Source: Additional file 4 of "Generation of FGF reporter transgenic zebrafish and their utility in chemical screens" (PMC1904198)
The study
The authors made transgenic zebrafish in which about 10 kb of DNA from the dusp6 gene, a target of FGF signalling, drives a destabilised green fluorescent protein (d2EGFP, half-life about 2 h). They use the fish to follow FGF activity in live embryos and to test small molecules.

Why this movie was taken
To follow the reporter over time in one living, otherwise untreated Tg(Dusp6:d2EGFP)pt6 embryo. Green is d2EGFP fluorescence; grey is the DIC image showing the embryo's shape. Single panel, low magnification, no labels, clock or scale bar in the frames shown. The embryo was held in 1% low-melting agarose in a glass-bottom dish. Images were taken every 5 min; the movie is described as running from gastrula to the 24-somite stage (158 frames in the file).

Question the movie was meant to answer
Where and when is reporter fluorescence seen as the embryo develops, and how does its distribution change?

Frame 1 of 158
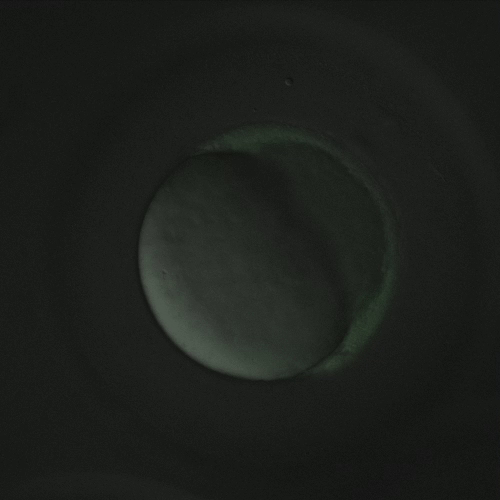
This is a zebrafish embryo early in gastrulation: a cap of blastoderm cells sits on one large yolk cell and spreads over it by epiboly while cells at its margin move inward to form mesoderm and endoderm. The cap covers roughly half of the yolk, which remains bare at the vegetal side, and its rim looks thicker than the thin sheet over the animal pole, consistent with a germ ring at about 50% epiboly or shield stage.

In zebrafish, the margin secretes FGF ligands such as Fgf8 and Fgf3. Receptors signal through Ras and ERK to switch on dusp6, whose phosphatase product dephosphorylates ERK and so restrains the pathway. Here dusp6 regulatory DNA drives d2EGFP, which reports that response with a delay for synthesis and maturation, and a memory of a couple of hours.

Reporter is already present but weak, strongest in the marginal blastoderm on both sides of the cap and fainter toward the animal pole, as expected if FGF acts near its marginal source. Some maternally supplied reporter could contribute. I cannot yet tell which side is dorsal. The diffuse glow of the yolk is probably autofluorescence and DIC shading. The movie will test where FGF responses persist, fade or arise as the axis forms.

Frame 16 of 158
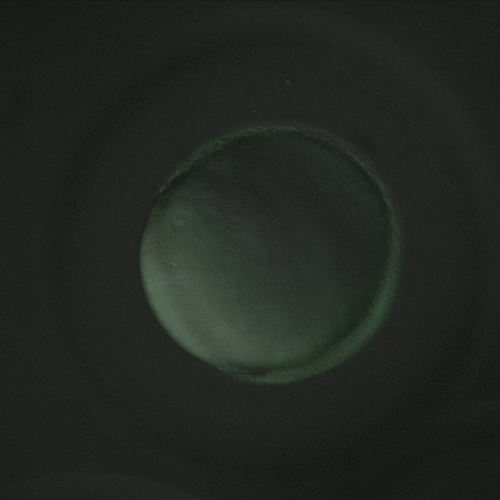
The blastoderm is spreading over the yolk by epiboly: over about 75 min its margin advances steadily vegetally on both sides, leaving only a smaller vegetal cap bare, roughly 75-80% epiboly. Known drivers are radial intercalation of deep cells, which thins the sheet, and the yolk syncytial layer, whose microtubules and contractile actomyosin help tow the margin.

The two sides now differ. One flank keeps a thick, reporter-positive layer, while the opposite flank has thinned and its signal is weaker. Convergence gathers cells dorsally and depletes them ventrally, so the thick flank is probably dorsal, though no axis is visible yet. Its brightness may reflect more cells in the light path as well as stronger FGF response. Given d2EGFP's roughly 2 h half-life, some signal is inherited from earlier marginal signalling.

The brighter glow over bare yolk is not evidence of FGF activity; autofluorescence or out-of-focus marginal cells could explain it.

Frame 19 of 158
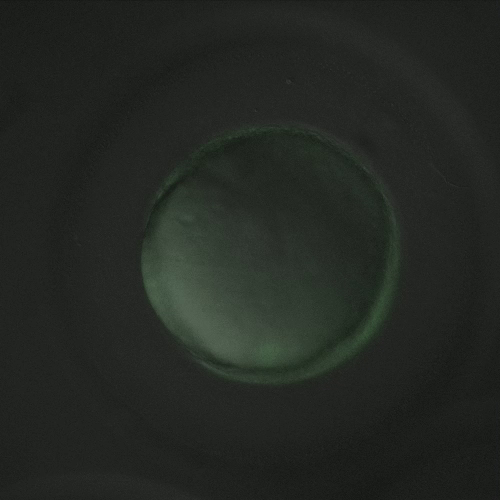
The blastoderm continues epiboly, and its margin moves vegetally along both flanks in these 15 min. The bare yolk shrinks toward a small cap, which puts coverage at roughly 85-90%. The thick flank stays reporter-positive and the opposite flank remains thin, so the proposed dorsal-ventral difference holds.

A local rise in reporter is also becoming visible: a small patch at the vegetal end of the thick flank, close to where the blastoderm meets bare yolk, grows brighter and broader step by step. That is where dorsal forerunner cells belong; they stay clustered at the leading edge of the dorsal margin and move with it toward the vegetal pole instead of turning inward (PMC4958335). The patch is therefore probably the forerunner cluster, which also supports reading the thick flank as dorsal. Axial mesoderm just behind the margin remains possible at this resolution. Since its surroundings do not brighten similarly, cells there are probably accumulating d2EGFP rather than only retaining marginal reporter, although convergence, thickening or movement into focus could concentrate existing signal.

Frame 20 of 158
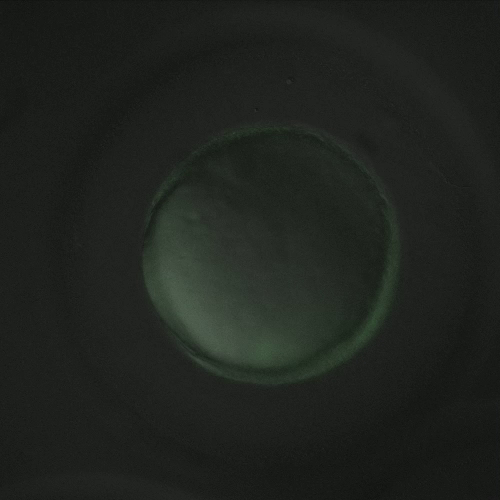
The blastoderm continues closing over the yolk. In these 5 min its margin moves slightly vegetally on both flanks, so coverage is probably near 90%. At this late stage, other zebrafish work shows actomyosin in the yolk syncytial layer helping to pull the narrowing margin toward the vegetal pole.

The reporter patch at the dorsal margin does not brighten further, and it shifts only slightly, by some 15-20 µm if the embryo is about 0.7 mm wide, in the direction the margin is moving. Travelling with the edge is what a forerunner cluster should do. It looks slightly dimmer and more diffuse, but the embryo as a whole is dimmer and softer too, so a change in focus or illumination is more likely than loss of FGF signalling. With a half-life of about 2 h, d2EGFP turnover would remove only about 3% in 5 min, even if synthesis stopped. Persistence makes a passing flicker less likely, but the earlier case for active accumulation is not strengthened. The thick flank keeps its reporter signal.

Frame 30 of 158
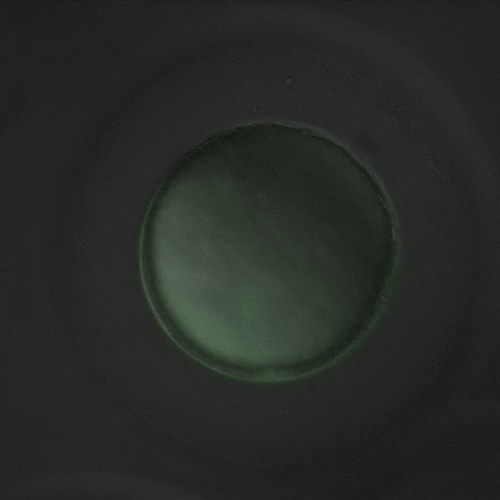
The blastoderm closes over the last yolk, bringing the embryo to about bud stage. The opening leaves the profile within the first 10-15 min because the embryo turns it onto the near face. There the study's fluorescence-only recording of what appears to be this same embryo shows a reporter-poor disc of bare yolk that shrinks and is gone by about the end of the interval. Closure is therefore somewhat later than the outline alone suggests.

The reporter patch rides on the dorsal edge of this closing opening for most of the 50 min and moves with it across the near face, as expected of forerunner cells. The thick flank thins and dims as it rolls out of profile, so I would not read that dimming as FGF loss, and its dorsal identity still stands. The patch's contrast against its surroundings weakens by about a third on the way; more depth or tissue above it could explain this.

A second, smaller reporter area appears midway at the opposite edge of the opening, then blends with neighbouring glow. It is probably closing margin, where FGF ligands are known to be expressed, newly exposed by the turn. A small reporter-positive thickening also now indents the border near the patch, possibly the forming axis in profile.

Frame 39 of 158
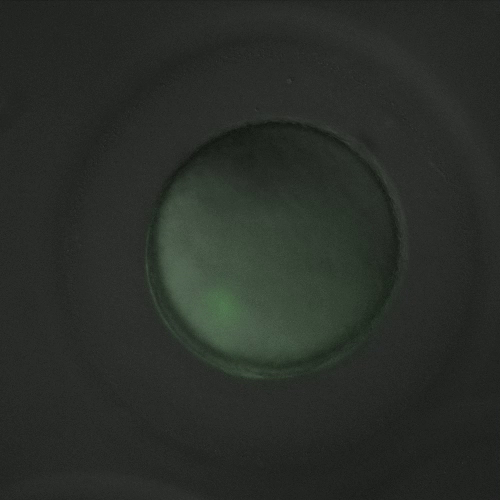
The embryo, now probably around bud stage or just past it, condenses its probable forerunner cluster. The reporter patch, left where the dorsal margin closed, brightens gradually over about 40 min while staying almost in place. Its excess over the surroundings rises by roughly two thirds, while the surrounding glow rises by only about a tenth. That favours new d2EGFP accumulating there, because inherited protein with a half-life of about 2 h should fade. Continued convergence could add to the rise by packing reporter-positive cells more tightly; forerunner cells are known to gather into a rosette before a lumen opens among them (PMC5542556).

In the last 5 min the patch moves abruptly toward the nearby flank and looks sharper, while the small notch in the border is lost from profile. The embryo has probably rolled again, so this final gain may partly reflect a better view or focus.

The patch's history at the dorsal margin places it at the tail end of the future axis, although no head, tail or somites are visible yet to confirm this. The border layer remains weakly reporter-positive and now looks thicker beside the patch, possibly axial tissue turning into profile.

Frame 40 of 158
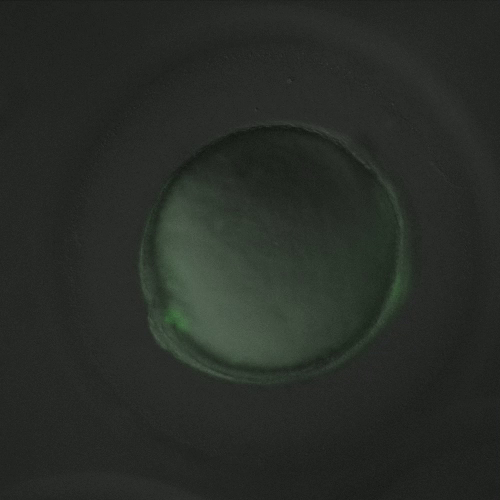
The embryo now shows FGF response in at least two separate regions. It has almost certainly rolled: the known patch reaches the flank within 5 min, roughly 140 µm if the embryo is about 0.7 mm wide, much faster than gastrula cells typically migrate. The second reporter domain, on the far flank, probably came into profile with this turn rather than switching on, since 5 min is very short for making and maturing d2EGFP.

The patch looks compact and sharp at the inner, yolk-facing side of a new bulge in the border, and a thick cell layer runs from there toward the second domain. That layout suggests the body axis seen from the side, with the bulge as tailbud and the far domain as prospective midbrain-hindbrain. The patch's earlier place at the closing dorsal margin supports this orientation, and its position beneath the tailbud is where forerunner cells are expected to end up. Neither head nor somites are clear yet. The patch's sharper look may be focus, not stronger signalling.

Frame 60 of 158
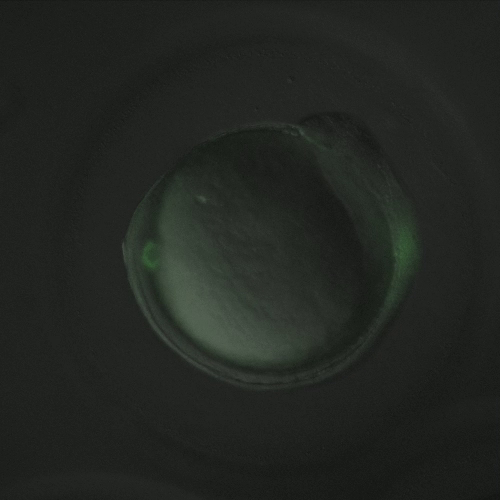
The embryo is lengthening its axis and shaping Kupffer's vesicle, the ciliated organ that later sets left-right asymmetry. Over 100 min the compact reporter patch rounds up and, in about the last 20 min, becomes a ring with a dim centre on the yolk-facing side of the tailbud, as expected if reporter-positive cells surround a fluid lumen. In other zebrafish work, dorsal forerunner cells build this vesicle and FGF signalling is among the pathways that support its cilia (PMC5542556). The same patch can be followed from the closing dorsal margin to this ring, which strongly supports the forerunner reading.

The opposite end thickens into a head, supporting the proposed orientation. Its broad reporter domain sits on the neural side, probably midbrain-hindbrain, and persists for nearly one d2EGFP half-life with little loss of peak brightness, suggesting continued synthesis. Both domains move away from the intervening trunk, consistent with convergent extension, though yolk drift shows some rolling. A faint signal near the head's anterior edge may be forebrain. Somites are not clearly resolved.

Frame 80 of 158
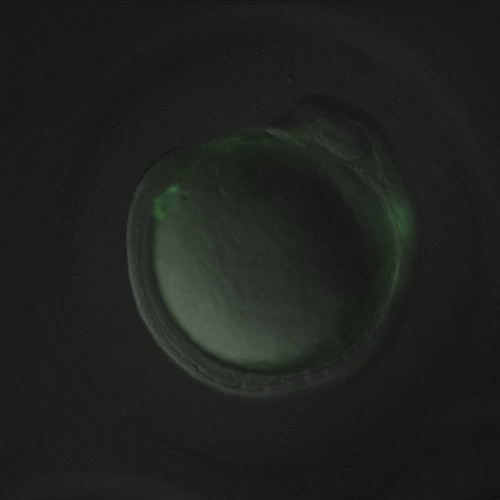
The embryo is segmenting its trunk and extending its axis around the yolk. Paraxial mesoderm now forms a row of somite blocks opposite the head, with boundaries that sharpen over these 100 min. The tailbud and the midbrain-hindbrain domain travel in opposite directions around the yolk, each toward the other across the ventral side, so elongation contributes rather than rolling alone.

Kupffer's vesicle appears to enlarge: its reporter-positive ring widens, then becomes an irregular arc, weaker on the yolk-facing side. Fluid secretion into the lumen, driven by CFTR in other zebrafish work, would stretch the lining. Tilt or uneven FGF response could explain the gap.

In the head, an oval outline emerges, probably an optic vesicle. The midbrain-hindbrain reporter narrows to a sharper peak, consistent with continued synthesis at the boundary while flanking d2EGFP decays, though reorientation may contribute. Faint signal along the yolk ahead of the head has become clearer; its tissue is uncertain.

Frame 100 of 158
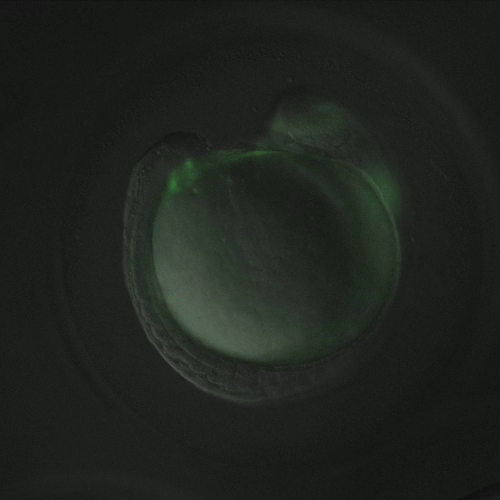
The embryo is starting to free its tail from the yolk and is probably switching on a new FGF response in the forebrain or eye. Over 100 min the tailbud swells and overhangs the yolk, leaving a notch, while somite boundaries become clearer along the trunk. This fits mid-segmentation, roughly 14-16 somites.

Reporter rises gradually in the head around the optic outline, mainly in the second half of the interval. The gradual rise favours new d2EGFP synthesis; in other zebrafish work, Fgf8 and Fgf3 from the forebrain and optic stalk pattern the nasal retina. Head turning may contribute. The midbrain-hindbrain domain persists but looks more diffuse, so its earlier sharpening may have been partly a matter of view.

Kupffer's vesicle stays open. Its wall shows as a few bright spots and its lumen looks less dark toward the end, but its outline does not shrink, so tilt or neighbouring glow is likelier than collapse. The signal between head and tail brightens steadily into a thin line along the yolk, possibly anterior mesendoderm such as hatching gland, or a reporter-positive layer at the yolk surface seen edge-on.

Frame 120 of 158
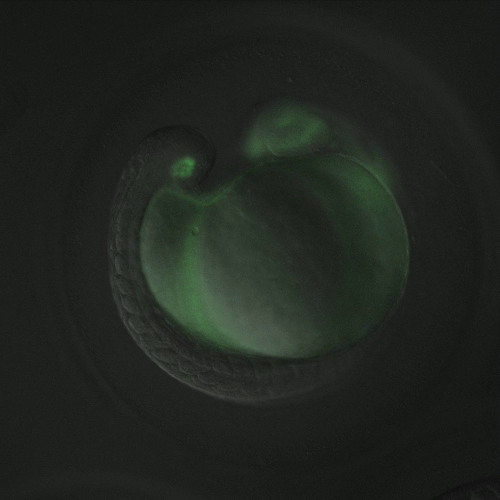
The embryo is lifting its tail off the yolk while Kupffer's vesicle closes. The tailbud curls free and the notch deepens, with the reporter-positive vesicle carried into the tail. Its ring and dim lumen are clear midway; then, in the last 35 min, the ring shrinks to a compact, speckled cluster. In other work the lining cells converge into the lumen, the vesicle falls apart and its cells become migratory and join tail tissues (PMC12211557). Bright remaining cells could reflect continued FGF response or packing of d2EGFP made earlier.

The yolk indents beneath the tail, probably starting the yolk extension. A fluorescent, streaked band appears along this fold and brightens nearly threefold, while the middle of the yolk hardly changes. A rise this local is unlikely to be shading alone. It could be reporter in the yolk syncytial layer or in tissue spread over the yolk, but folding could also concentrate autofluorescence, so I would not yet call it new FGF activity.

Reporter keeps rising around the eye, by roughly two thirds at its brightest, supporting ongoing synthesis there, while the midbrain-hindbrain domain looks weaker and blurrier, possibly because the head turned. Somite blocks look clearer, consistent with roughly 18-20 somites.

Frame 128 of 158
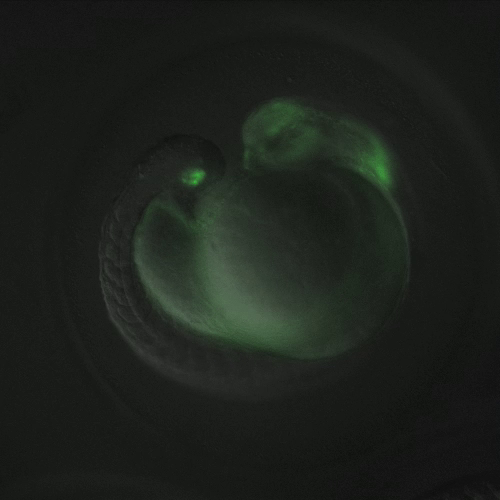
The embryo still has a strong FGF-response domain behind the eye, probably the midbrain-hindbrain boundary. It strengthens slightly over the first half hour, then becomes much brighter and sharper in the last 5 min, as the eye outline and the rest of the head also change. That step is too fast for d2EGFP synthesis and maturation, so the head has probably rolled this domain into view. My earlier impression of weakening therefore reflected head position rather than loss of signalling. Neighbouring hindbrain tissue could contribute. Reporter also persists around the eye and anterior head, but this turn makes a further rise there hard to judge.

The tail keeps lengthening toward the head, and the yolk fold deepens beneath it, as expected early in yolk extension. The reporter-positive cluster left by Kupffer's vesicle stays compact and bright as the tail carries it along, with no clear lumen, supporting closure. The fluorescent band on the yolk stops brightening and fades by about a sixth even before the turn, then shifts and broadens with it. Changing yolk shape could explain this as well as reporter loss, so the tissue behind the band stays open.

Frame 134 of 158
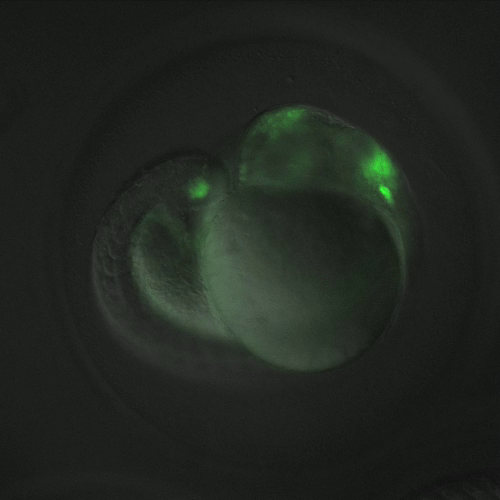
The embryo's hindbrain-side FGF response proves to be at least two neighbouring domains. As the head continues to turn, mostly in the first 5 min and then slowly, the single region behind the eye separates into a broad patch on the neural side and a small, very bright spot behind it, next to the yolk. The broad patch is probably midbrain-hindbrain boundary. The spot could be adjacent hindbrain, the otic placode or vesicle, which needs hindbrain FGF in other zebrafish work, or trigeminal placode, which in chick forms beside this boundary under its FGF and Wnt signals (PMC2649920). Over the remaining 25 min the patch brightens by about half and the spot by about a third, while the head barely shifts and the tail cluster stays constant. New d2EGFP therefore probably contributes, although slow rolling could still bring both into better focus.

Reporter at the front of the head now concentrates along its outer edge, possibly forebrain seen from a new angle. The cluster left by Kupffer's vesicle becomes rounder, and a few reporter-positive specks now stand apart from it on the side away from the yolk. They may be the first cells to leave it, as cells do after collapse in other work (PMC12211557), although the turn could have exposed them. The cleft between yolk ball and yolk extension looks sharper, which fits continued yolk shaping, although the turn also helps expose it.

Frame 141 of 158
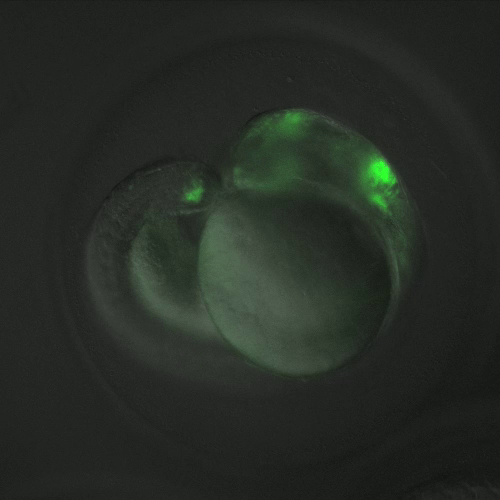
The embryo keeps up strong FGF response around the midbrain-hindbrain region while the head slowly turns. Over 35 min the broad patch becomes brighter and more compact, mostly in the last 20 min, while the small spot behind it softens, spreads and draws closer until speckled signal bridges the two. Opposite trends in neighbours this close suggest that rotation and a focus shift contribute. Continued d2EGFP synthesis probably adds to the patch, which has now risen steadily for about an hour while the tail cluster has not. The link makes adjacent hindbrain somewhat likelier for the spot, but an otic or trigeminal identity remains possible.

At the front of the head, a small reporter area beside the yolk gradually becomes clearer, as does diffuse signal in the middle of the head. These could be ventral forebrain, optic tissue or facial ectoderm, newly exposed or newly responding.

The former Kupffer's vesicle cluster becomes irregular, with more reporter-positive specks beside it on the side away from the yolk. This favours cells beginning to spread out of the cluster. It still shows no clear lumen.

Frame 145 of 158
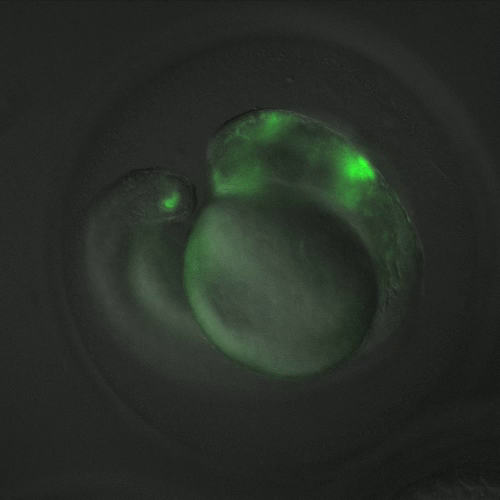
The embryo keeps FGF responses active at both ends of the head while it slowly rolls. Head, yolk and tail shift together over these 20 min, and more of the hindbrain and anterior trunk comes into view behind the bright patch. The patch stays strong on the neural side, while the spot behind it loses its speckle and becomes a diffuse extension toward the yolk. The two now resemble one band across the neural tube, as expected of the midbrain-hindbrain boundary, where Fgf8 is known to signal. This weakens my otic suggestion, although rotation could overlay separate tissues.

At the front of the head, reporter beside the yolk becomes clearer and the outer-edge domain remains, leaving a weaker region between them and the boundary. Separate forebrain or nasal-optic responses are likely. The turn prevents me from calling the clearer signal new synthesis.

The former Kupffer's vesicle cluster looks smaller, but it brightens midway before softening again, so it is not losing reporter. Specks still extend from it, which fits cells continuing to leave the cluster, though tilt also changes its shape.

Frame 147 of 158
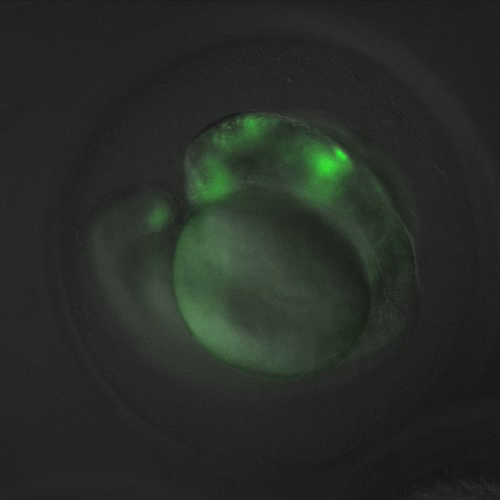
The embryo rolls further, probably without changing its FGF responses. Head, yolk and tail shift together, mostly in the second 5 min, and the tail tip blurs as it leaves focus. The former Kupffer's vesicle cluster fades into a soft spot in the same step, so this is not evidence of d2EGFP loss. Early muscle twitches, known from about 17-18 somites, might drive such jumps, but no twitch is resolved here.

A small, sharp spot now separates from the dorsal rear edge of the midbrain-hindbrain patch, while fainter signal still reaches from the patch toward the yolk. This dorsal spot is probably not the earlier one: that spot lay on the yolk side of the patch and had already blurred into the extension. The new spot could be dorsal roof of the boundary region or nearby hindbrain. It could also be the partner of the earlier spot on the other side of the head, turning into profile as the first leaves focus, which would suit a paired structure such as trigeminal or otic placode.

At the front of the head, reporter beside the yolk becomes a compact patch set back from the edge. That favours ventral forebrain or optic stalk over surface ectoderm, though the roll leaves this uncertain.

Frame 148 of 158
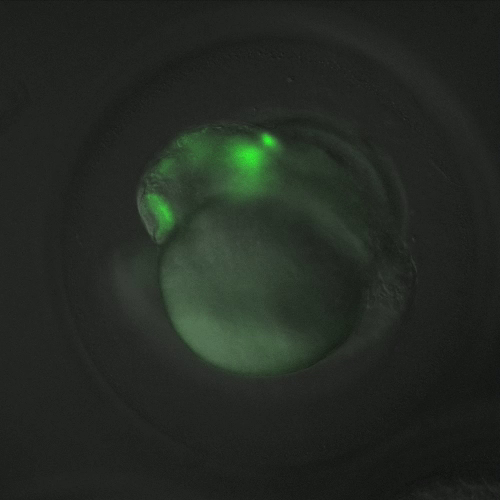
The embryo turns abruptly within its enclosure, carrying its FGF-response domains with it, and probably does not change them. The head swings forward over the yolk by roughly a third of a yolk diameter in 5 min, far too fast for growth. The trunk blurs and the tail almost disappears from focus. The former Kupffer's vesicle cluster is lost from view with it, so its absence says nothing about d2EGFP turnover. Spontaneous trunk contractions, known at this stage, remain a plausible cause, but 5 min sampling cannot show them.

The midbrain-hindbrain patch and the small dorsal spot travel together and stay bright, which supports neighbouring parts of one brain region. The spot now stands slightly apart behind the patch, so it could be the dorsal boundary or adjacent hindbrain.

At the front of the head, the reporter patch sharpens into a crescent beneath a reporter-poor outer layer. This supports a position inside the head, perhaps ventral forebrain or nasal retina, rather than surface ectoderm. Its brightening is probably focus, not new synthesis.

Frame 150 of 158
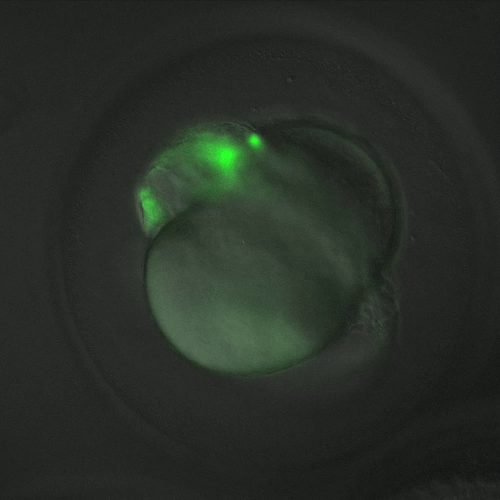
The embryo keeps rolling over these 10 min, now more gradually, and its head FGF-response domains persist with no clear change in signalling. Head and yolk shift together, while the blurred tail shadow beside the yolk fades, so its loss still says nothing about reporter there.

The turn brings a rounded, reporter-poor structure into view just behind the anterior reporter patch, probably the eye. The patch would then lie at the eye's front edge, fitting nasal retina, adjacent forebrain or olfactory tissue, all close to known FGF sources in other zebrafish work.

The midbrain-hindbrain patch becomes a wedge, broad dorsally and tapering toward the yolk, with diffuse signal now reaching forward over the midbrain. That spread is probably a new view of existing d2EGFP. The small dorsal spot keeps its brightness, but its gap from the patch widens, which weakens my claim that they move as one unit. They may lie at different depths, with the spot in dorsal hindbrain or a separate tissue.

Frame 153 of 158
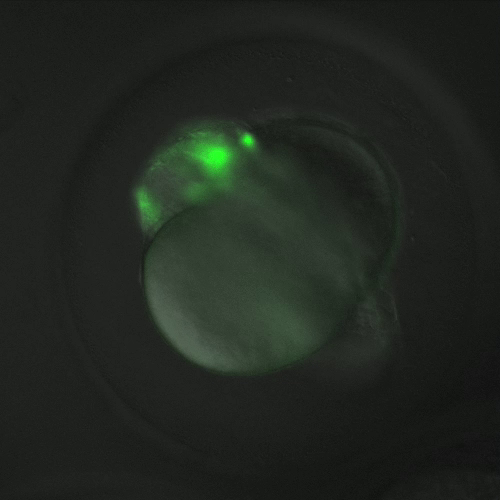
The embryo keeps its main head FGF responses while rolling slowly, and a further reporter domain becomes distinct below the midbrain. Behind the eye, next to the yolk, faint signal that had merged with the lower end of the midbrain-hindbrain wedge gathers over these 15 min into a separate, rounded patch. Its gradual appearance allows some new d2EGFP synthesis, but the midbrain-hindbrain domain and the dorsal spot shift toward the eye more than the anterior patch does, so rotation probably separates overlapping tissues. Its position could fit pharyngeal arch or pouch tissue, where FGF signalling is known from other zebrafish work, or ventral midbrain; I cannot distinguish them.

The midbrain-hindbrain domain looks more compact as its lower end parts from this patch, which suggests that the earlier wedge combined more than one tissue. The dorsal spot stays bright and separate, and the anterior patch remains at the eye's front edge. The yolk glow dims within 5 min together with the whole field, so that drop is illumination rather than reporter loss.

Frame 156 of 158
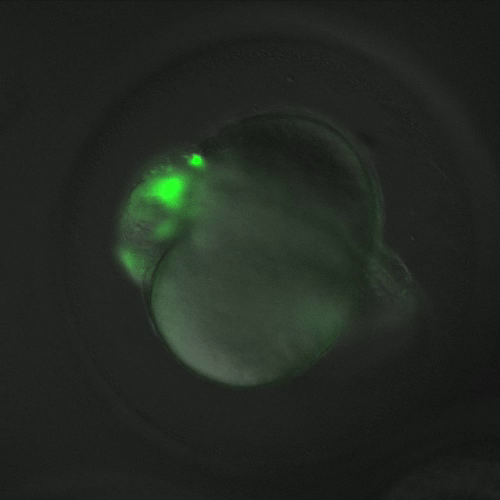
The embryo swings its whole body around, carrying a stable set of head FGF-response domains with it. Little changes for 10 min; then, in the last 5 min, the head turns roughly 20-25° over the yolk while the tissue on the opposite side, probably the tail base, shifts in the same rotational sense. This is too fast for growth; a muscle contraction or passive slip would fit, though neither is resolved.

The anterior patch, the patch below the midbrain, the midbrain-hindbrain domain and the dorsal spot keep their order and nearly their spacing, as expected if the head turns as one rigid unit. The patch below the midbrain survives the turn as a distinct body, which supports a real separate domain. The dorsal spot also keeps its distance from the midbrain-hindbrain domain, so my doubt that they move together was too strong. The spot gains a sharp, irregular outline, suggesting a small superficial cell group in focus, possibly dorsal hindbrain. No new FGF response is evident.

